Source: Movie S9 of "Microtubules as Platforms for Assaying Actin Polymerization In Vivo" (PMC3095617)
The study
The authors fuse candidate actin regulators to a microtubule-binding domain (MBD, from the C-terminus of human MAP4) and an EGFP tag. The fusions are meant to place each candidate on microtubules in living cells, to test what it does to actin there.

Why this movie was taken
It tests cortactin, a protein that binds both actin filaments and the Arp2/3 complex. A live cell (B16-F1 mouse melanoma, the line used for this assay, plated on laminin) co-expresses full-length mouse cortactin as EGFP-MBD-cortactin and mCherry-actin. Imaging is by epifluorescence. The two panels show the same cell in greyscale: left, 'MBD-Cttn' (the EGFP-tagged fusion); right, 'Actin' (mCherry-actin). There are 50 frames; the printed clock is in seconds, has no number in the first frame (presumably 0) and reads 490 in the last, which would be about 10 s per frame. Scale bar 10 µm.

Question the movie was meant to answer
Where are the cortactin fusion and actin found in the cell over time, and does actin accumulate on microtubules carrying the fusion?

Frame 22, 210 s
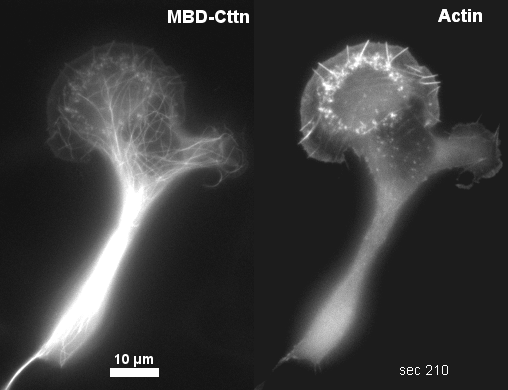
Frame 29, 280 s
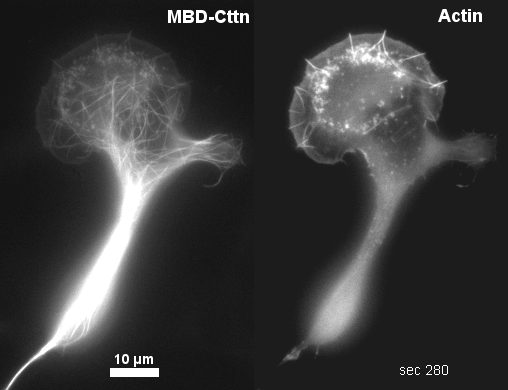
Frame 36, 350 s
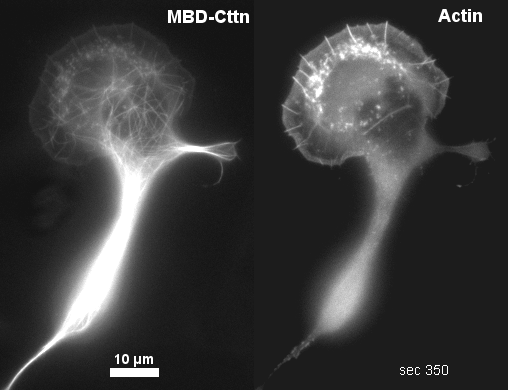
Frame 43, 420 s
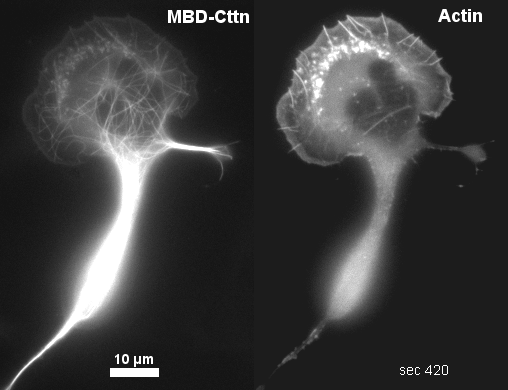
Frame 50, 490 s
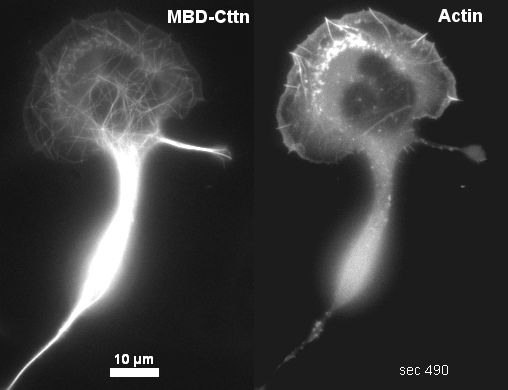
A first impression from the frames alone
The actin-poor area invades the smooth actin zone as rounded, sharply bounded discs. Seen: small dark notches appear around the trunk-facing puncta at about 310-330 s and enlarge into rounded discs with convex borders by 390-490 s. The borders advance into the smooth zone while a straight fibre in the area stays put. Microtubules remain sharp there and curve around one disc, and the earlier notes measured only a slight dip in diffuse fusion signal. Inference: rounded, growing fronts suggest either a large fluid compartment such as a vacuole or macropinosome, a lobed nucleus pressing close to the substrate, or local loss or detachment of an actin cortex. The notes favoured thin cytoplasm, which does not readily explain the disc shape.

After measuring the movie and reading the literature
Dark discs are probably the nucleus moving forward
In one cell, the dark rounded discs that seem to invade the smooth actin zone are most likely the front lobes of the cell nucleus moving forward, and the notch between the lobes lies at a knot of microtubules that was there first, although no DNA stain was used to prove it.

The test that would settle this, a DNA or nuclear-envelope marker, is not in the movie, and everything below rests on one cell.

Dark rounded lobes do push into the smooth actin zone in the second half of the movie. Notches appear around the trunk-facing puncta at about frames 31-34 and two convex fronts are clear from about frame 37. Repeated frames or misregistered panels do not explain them.

They are the front of one dark body that sits at the junction from frame 1 and travels. Between frames 28 and 50 its front advances about 10 µm and its rear about 7 µm; it was already moving before the lobes appeared and is fastest, 3.3 µm/min, in frames 33-42. It also grows 1.2 to 1.4 times over frames 28-50. Part of the sudden start is visual, because bright puncta that hid the border vanish.

The nucleus is the best explanation. Both labels are depleted, a fibre and puncta stay in place as the border passes, and the actin image of the trunk swelling shows no alternative nucleus. Similar dark ovals occur in 2 of 4 other movies opened. Against it, the body is darker in actin and larger than those ovals, and fusion depletion is weak over most of it. A small vacuole forming one lobe remains possible.

The remaining interest is the shape. The cleft is 2.3-4.5 µm deep, whereas the two reference ovals have concavities below 1 µm. Microtubule signal at the cleft ranks at the 87th-99th percentile of the front border in all 21 frame-threshold combinations, and was already high there at frames 30-36, before the cleft was clear. Earlier still, at frames 20-24, it was not higher there than at the later upper lobe. Sites were chosen afterwards, so microtubules indenting the nucleus is a hypothesis, not a result. None of four other movies shows such a front.

The source text found does not discuss it. Figure 5A apparently shows the same cell, unlabelled; Figure S5 is only a blot. Nuclear deformation beside microtubule bundles, including those made by GFP-Tau, is published (PMC12863304), as are rounded nuclear lobes around obstacles (PMC9376816). What is left is the minute-scale order of events in one cell. A DNA stain with MBD alone, the fusion and untransfected cells would decide.

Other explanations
(a) Vacuole or macropinosome (about 5%). For: rounded fronts, growth, exclusion of both labels, stronger actin contrast than the reference nuclei. Against: continuous with a nucleus-sized body present from frame 1; no other nucleus candidate found. A small vacuole forming one lobe is not excluded.
(b) Local loss or detachment of the ventral actin cortex (about 3%). For: actin falls more than fusion. Against: fibre and puncta persist, fusion falls too, the rear border advances as well.
(c) Thin cytoplasm only (about 4%). For: both channels fall. Against: unequal falls in the tip (actin about 0.35, fusion about 0.65), though fusion haze weakens this test; travelling convex borders not expected.
(d) Display, focus, bleaching or saturation artefact (about 1%): no repeats, good registration. The fusion-panel sharpness measure rises late (about 13 to 27) and could sharpen outlines, but not displace both edges.
(e) Two nuclei or a micronucleus: a sub-case of the best explanation, not excluded without DNA stain.
For the cleft: microtubules may simply collect in a cleft made by other forces, or look brighter beside a dark body. The earlier microtubule signal argues against pure after-the-fact collection but does not show force.

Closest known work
PMC12863304 (passages opened), nearest: in human fibroblasts, paclitaxel bundles microtubules and deforms interphase nuclei over hours; overexpressed GFP-Tau, also a microtubule-binding protein, gives bundles, with substantial nuclear deformation where they lie close to the nucleus. Same: an expressed microtubule binder and a misshapen nucleus beside bundles. Differs: nuclear marker, many cells; imaged every 2 h for paclitaxel.
PMC9376816 (passages opened): nuclei of migrating fibroblasts pass thin posts by deep transient invaginations separated by lobes of nearly constant curvature, at 0.34 µm/min. Same: advancing rounded lobes and a cleft. Differs: engineered posts, slower.
PMC516025 (passages opened): nocodazole prevents and taxol induces nuclear lobulation in HL-60 cells over days.
PMC4377574 (passages opened): invadopodial actin cores indent A375 melanoma nuclei by 400-500 nm.
PMC4245908 (abstract only): forward nuclear movement and microtubules in neurons.
LEFT AS NEW: only the timing, in 1 cell: microtubule signal at the site first, then two advancing lobes within minutes, with no drug or external obstacle.

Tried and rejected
Adaptive segmentation gave a spurious part of the area jump at frames 33-37; fixed thresholds used instead. Single-line tracking of rear and left edges jumped at puncta and neck edges. First fibre tracker failed in late frames, replaced. The S9 part of the positive control crashed and was rerun with one rule for all movies; the rerun shows S9 darker in actin than S11 and S5 and only weak fusion exclusion in S5. S11 area depends on threshold (about 55 or 100 µm²), S5 about 53-70 µm² at threshold 120, so size is a rough match only; S9 is larger. The first circle fit failed, repeated. The first cleft comparison used unequal sample sizes, repaired by equal boxes and ranks at three thresholds. Searches for nuclear translocation in B16 cells found no direct precedent; the search is limited to open titles and abstracts.

